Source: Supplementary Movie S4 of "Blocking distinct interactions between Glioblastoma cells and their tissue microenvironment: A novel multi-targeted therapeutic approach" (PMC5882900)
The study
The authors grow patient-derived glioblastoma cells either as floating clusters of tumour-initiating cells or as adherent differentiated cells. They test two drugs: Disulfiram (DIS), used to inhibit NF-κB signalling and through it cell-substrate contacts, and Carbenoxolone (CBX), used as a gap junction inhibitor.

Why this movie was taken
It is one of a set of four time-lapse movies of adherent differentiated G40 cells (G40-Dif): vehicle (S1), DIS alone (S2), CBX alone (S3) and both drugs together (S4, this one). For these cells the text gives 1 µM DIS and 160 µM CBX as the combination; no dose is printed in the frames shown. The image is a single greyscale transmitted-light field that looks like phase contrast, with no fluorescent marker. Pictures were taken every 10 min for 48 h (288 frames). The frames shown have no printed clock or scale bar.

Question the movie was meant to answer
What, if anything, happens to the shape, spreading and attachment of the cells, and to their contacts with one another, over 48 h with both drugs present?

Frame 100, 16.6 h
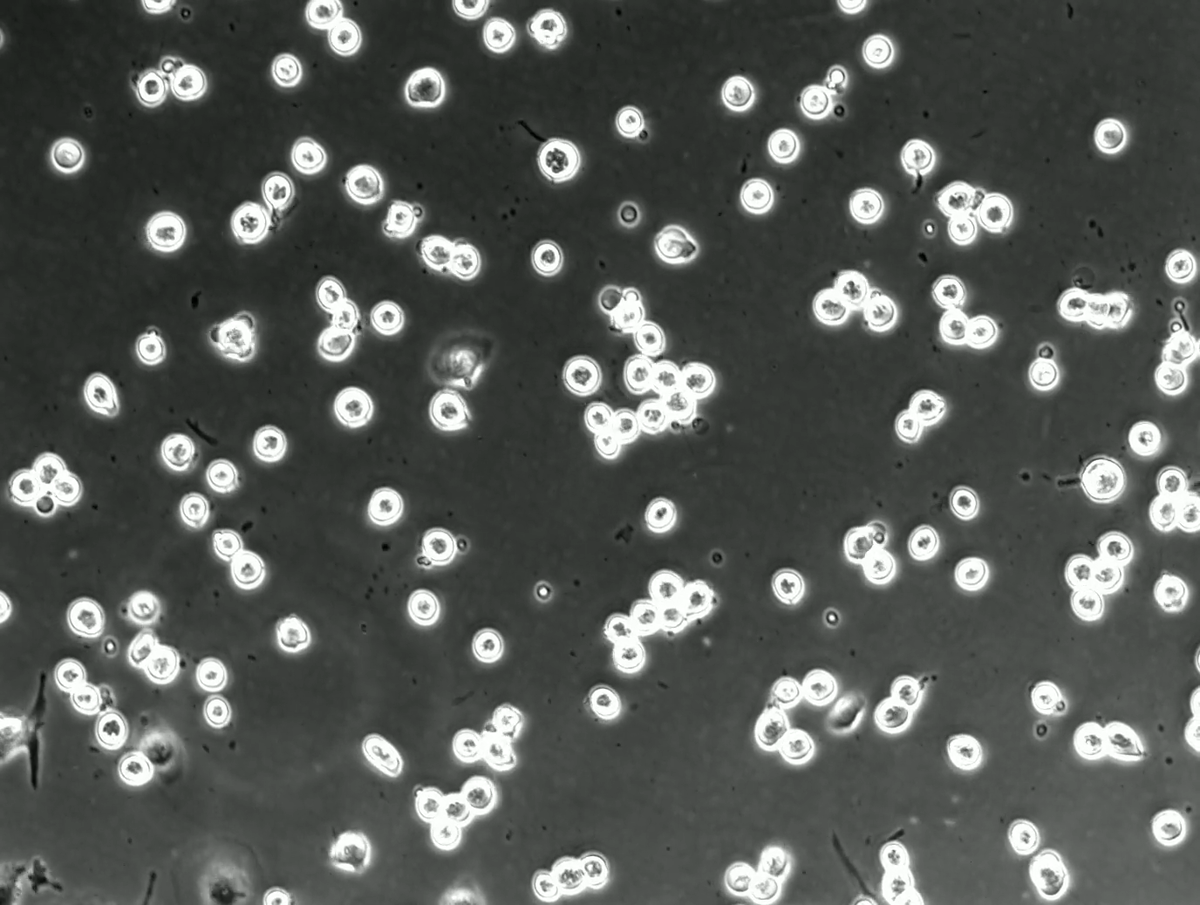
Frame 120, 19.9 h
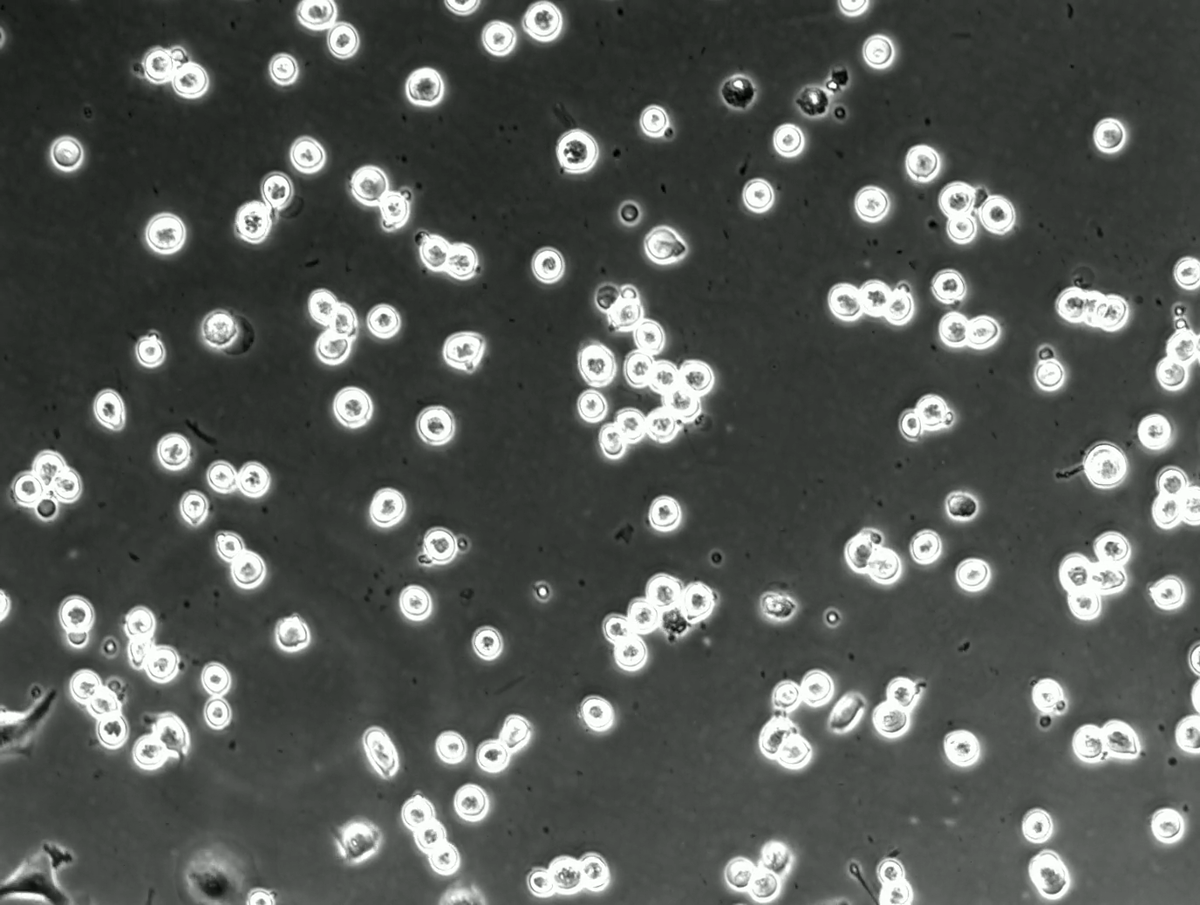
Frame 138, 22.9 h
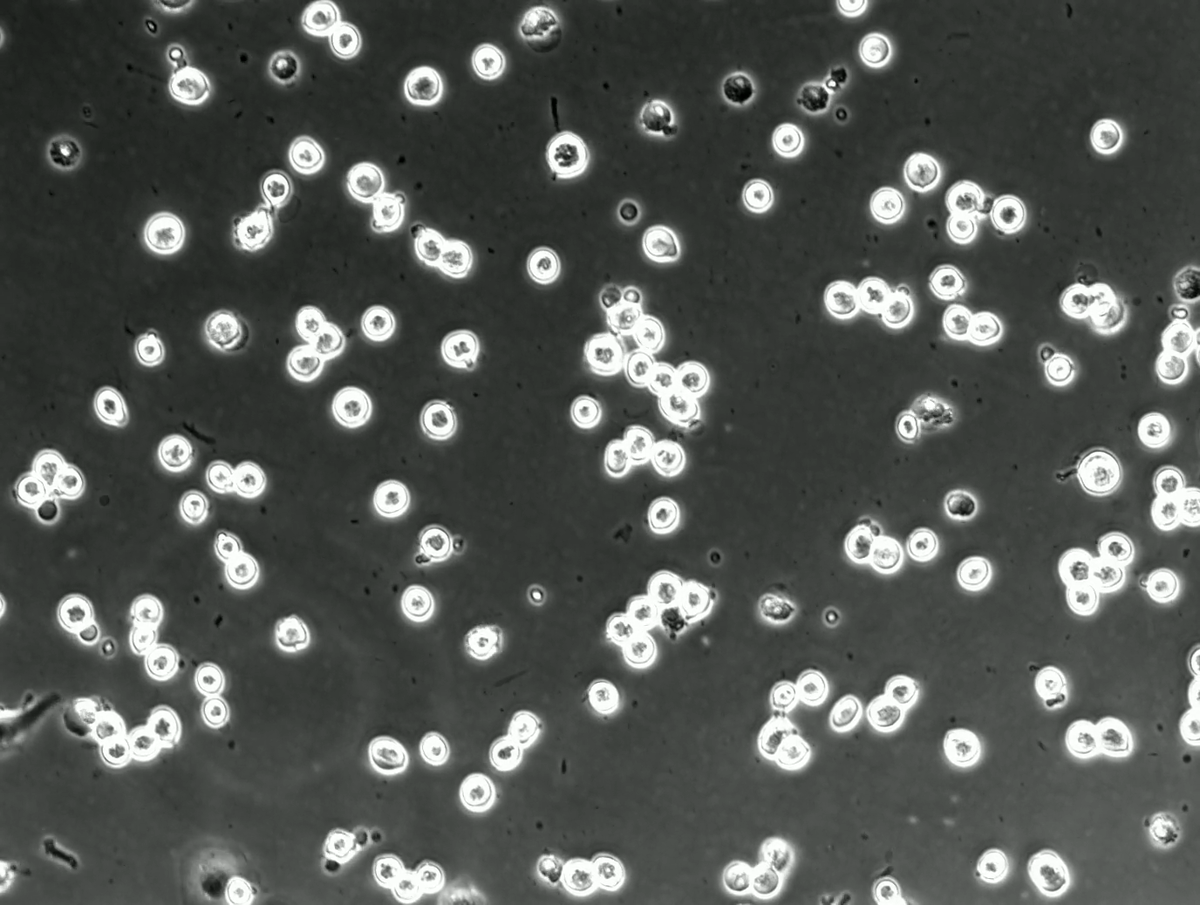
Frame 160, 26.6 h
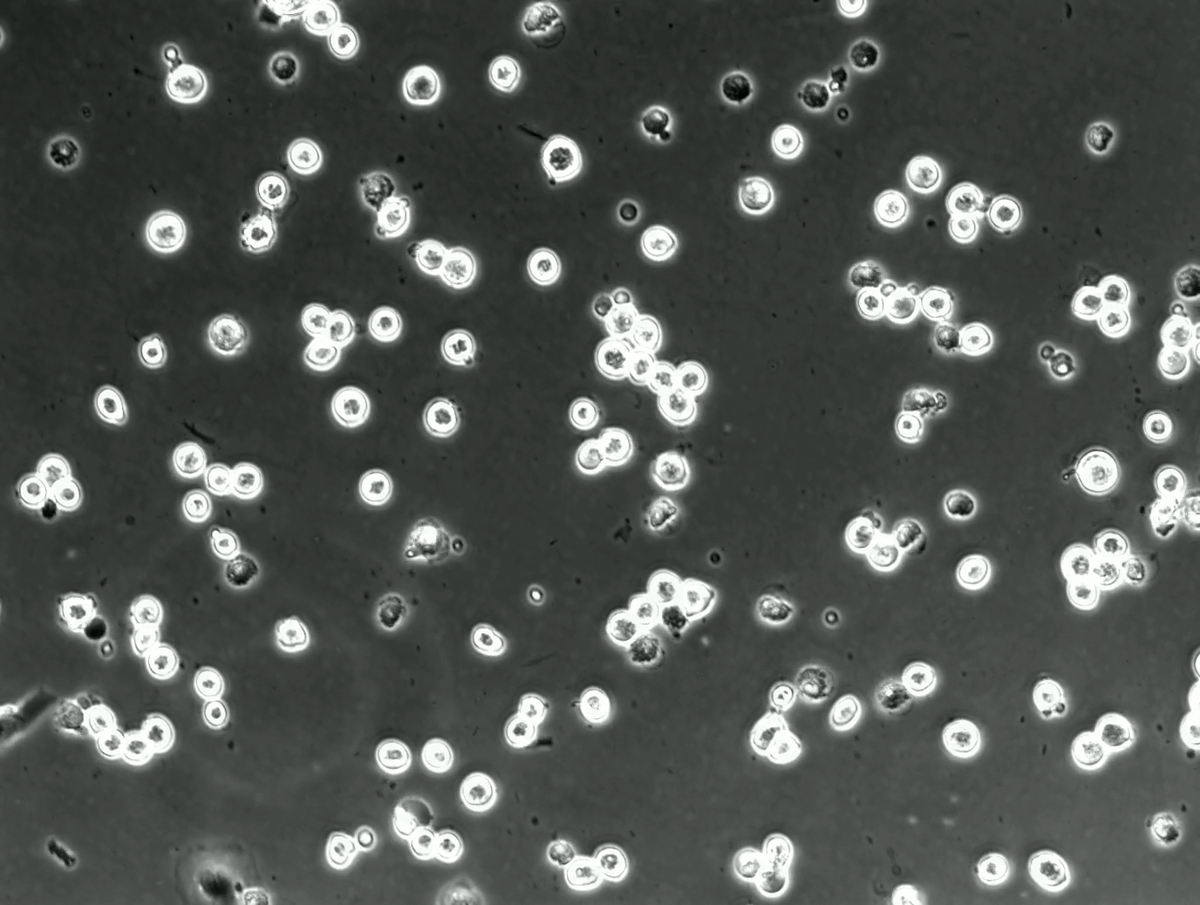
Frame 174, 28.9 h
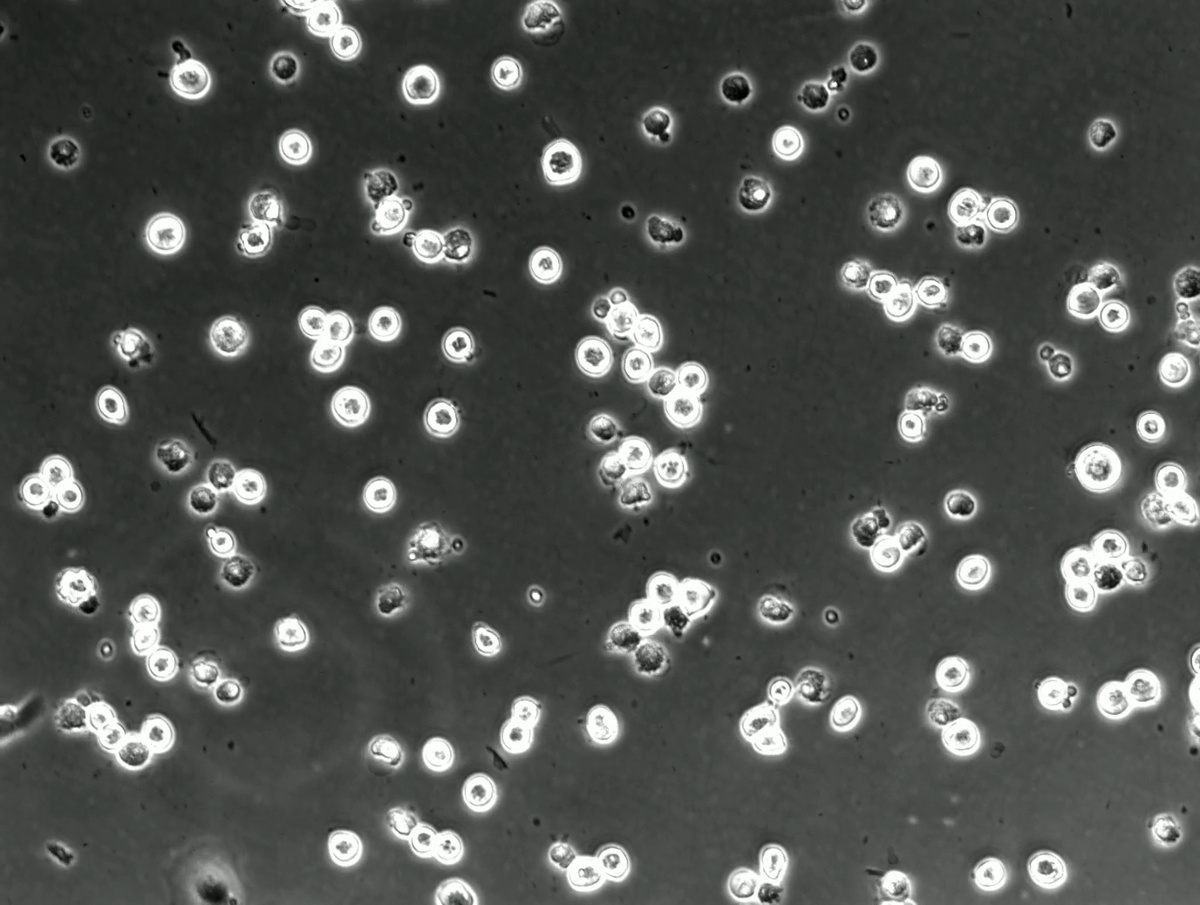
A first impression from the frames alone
A cell regains a spread margin late, loses it, and briefly spreads again. Seen (notes and frames): this cell flattens around a dark centre at about 15-16 h, holds a broad rim for many hours, gathers in by 33 h, joins a dark fan at about 44.5-45.3 h, and rounds again by about 46.7 h, when most neighbours are dull. Inference: in a rare cell, adhesion and protrusion can restart with both drugs present, so the rounded state is not irreversible. Drug decay, metabolism or efflux in this cell would fit, as would an intrinsically stronger adhesive state.

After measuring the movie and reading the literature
One cell stays spread while its neighbours round
In a field where two drugs together make almost every tumour cell round up within hours, one cell does not round and re-spread as first thought but stays flat and keeps moving its edge until about 46 hours, and one cell nearby pulls in and then puts out new extensions.

What is missing comes first. There is one movie of the combination, no drug re-addition or wash-out, no adhesion marker, and my automatic cell count failed. So this is the history of two cells, not a rate or a mechanism.

Adherent glioblastoma cells given disulfiram and carbenoxolone round up within hours. The first reader picked one cell at the lower left that seemed to recover: flat at 15-16 h, gathered by 33 h, fanned out at about 45 h, round by 46.7 h.

The cell and fan are real, but neither of the two earlier losses is. The cell slides to its final place by about 5 h, tethered to a neighbour. A pale rim surrounds its domed, bright body from about 6 to 15 h. The change near 15 h is the body flattening inside that rim. At 33 h the body is bright but the margin remains, and the centre is dark again an hour later. The rim is faint before about 12 h, so early continuity is a judgement by eye.

Later the cell does gain ground. A zone to its left goes from about 0.25 occupied to 0.85 by 42-46 h, while one on its right falls from 0.84 to 0.01; an empty zone reads 0.00. Simple contour boxes did not show this shift, because debris and a neighbour entered them. The fan joins the body and is drawn into it at 44-46.5 h, which argues against a remnant. A second cell hidden below the frame is not excluded, since the body is mostly out of view for about two hours.

The left-edge cell is closer to a restart. It is compact at 9.2 h, has two opposed processes by 15.8 h and is spread until about 30.5 h. It was never shown to detach. So new protrusion with both drugs added is seen in 2 of 2 unusual cells followed, but return from full detachment in 0 of 2.

Vehicle and carbenoxolone cells stay spread. With disulfiram alone one flat laggard persists among rounded neighbours to 43 h, so uneven timing is the simplest account. Its cause is untested. Many neighbours turn dull rather than recover.

The paper's plot leaves about 8% spread at 8 h, 3% at 16 h and none at 32 h; this cell is a minor exception. Fig 5e and S8c give zero velocity for the combination. Reversible rounding is known (PMC10165398). What remains new is modest: two single-cell histories.

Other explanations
1) True rounding then re-adhesion in this cell (about 10%). For: bright body f39-84 and f192-204; rim faint early. Against: rim visible around it in both periods.
2) Fan is remnant on the dish (about 5%). For: dark patchy texture at f250-262, and a fragment is left near x45 by a departed cell. Against: it changes shape between sampled frames 20 min apart, joins the body and is drawn in; activity 8-9 against about 0.6 in control.
3) A second cell makes the fan (about 5%). For: the body is mostly below the frame at f260-272, with a dull round cell beside it. Against: the dull cell stays round and separate and the fan leads to the returning bright body. A cell outside the frame is not excluded.
4) Drug decay, metabolism or efflux: cause untested, compatible with any of these histories. Against field-wide recovery: many neighbours turn dull by f193-240.
5) Focus, drift or splice artefact (<2%): neighbours sharp, no duplicates, small drift.
6) Dying-cell balloon, as around some dull neighbours late. Against: here the rim is present many hours earlier and its edge moves.

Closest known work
Nearest opened: PMC10165398 (passages): partial loss of adhesion triggers actomyosin-driven rounding; Accutase-rounded cells can respread on transfer to a substrate. Same: rounding is a reversible mechanical state. Differs: enzymatic detachment, no drug pair present.
PMC5882900 (source, passages and figures opened): population curve, same cells and drugs, no single-cell histories.
PMC7055924 (passages): single-cell time-lapse of variable death and division timing, and drug-tolerant melanoma cells. Differs: not attachment.
Search results only, not opened: PMC5790476 and PMC6943900 (disulfiram rapidly metabolised or degraded), PMC7614879 (respreading after mitosis).
Left as new: only the single-cell histories of 2 cells under this drug pair.

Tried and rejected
Edge tracer: threshold too high, almost no edges. Texture area: failed positive control at f284. Whole-ROI occupancy: early values contaminated by illumination and neighbours. Contour boxes after f186: contaminated and showed no clear shift. Automatic cell count: missed most cells, not used. Reading the bright body as a rounded, detached cell: rejected because a rim remains. A possible third case at the lower-left corner (blebby about f100, spread about f110-122, gone by f140) was not counted because the cell crosses the frame edge and its identity is uncertain.

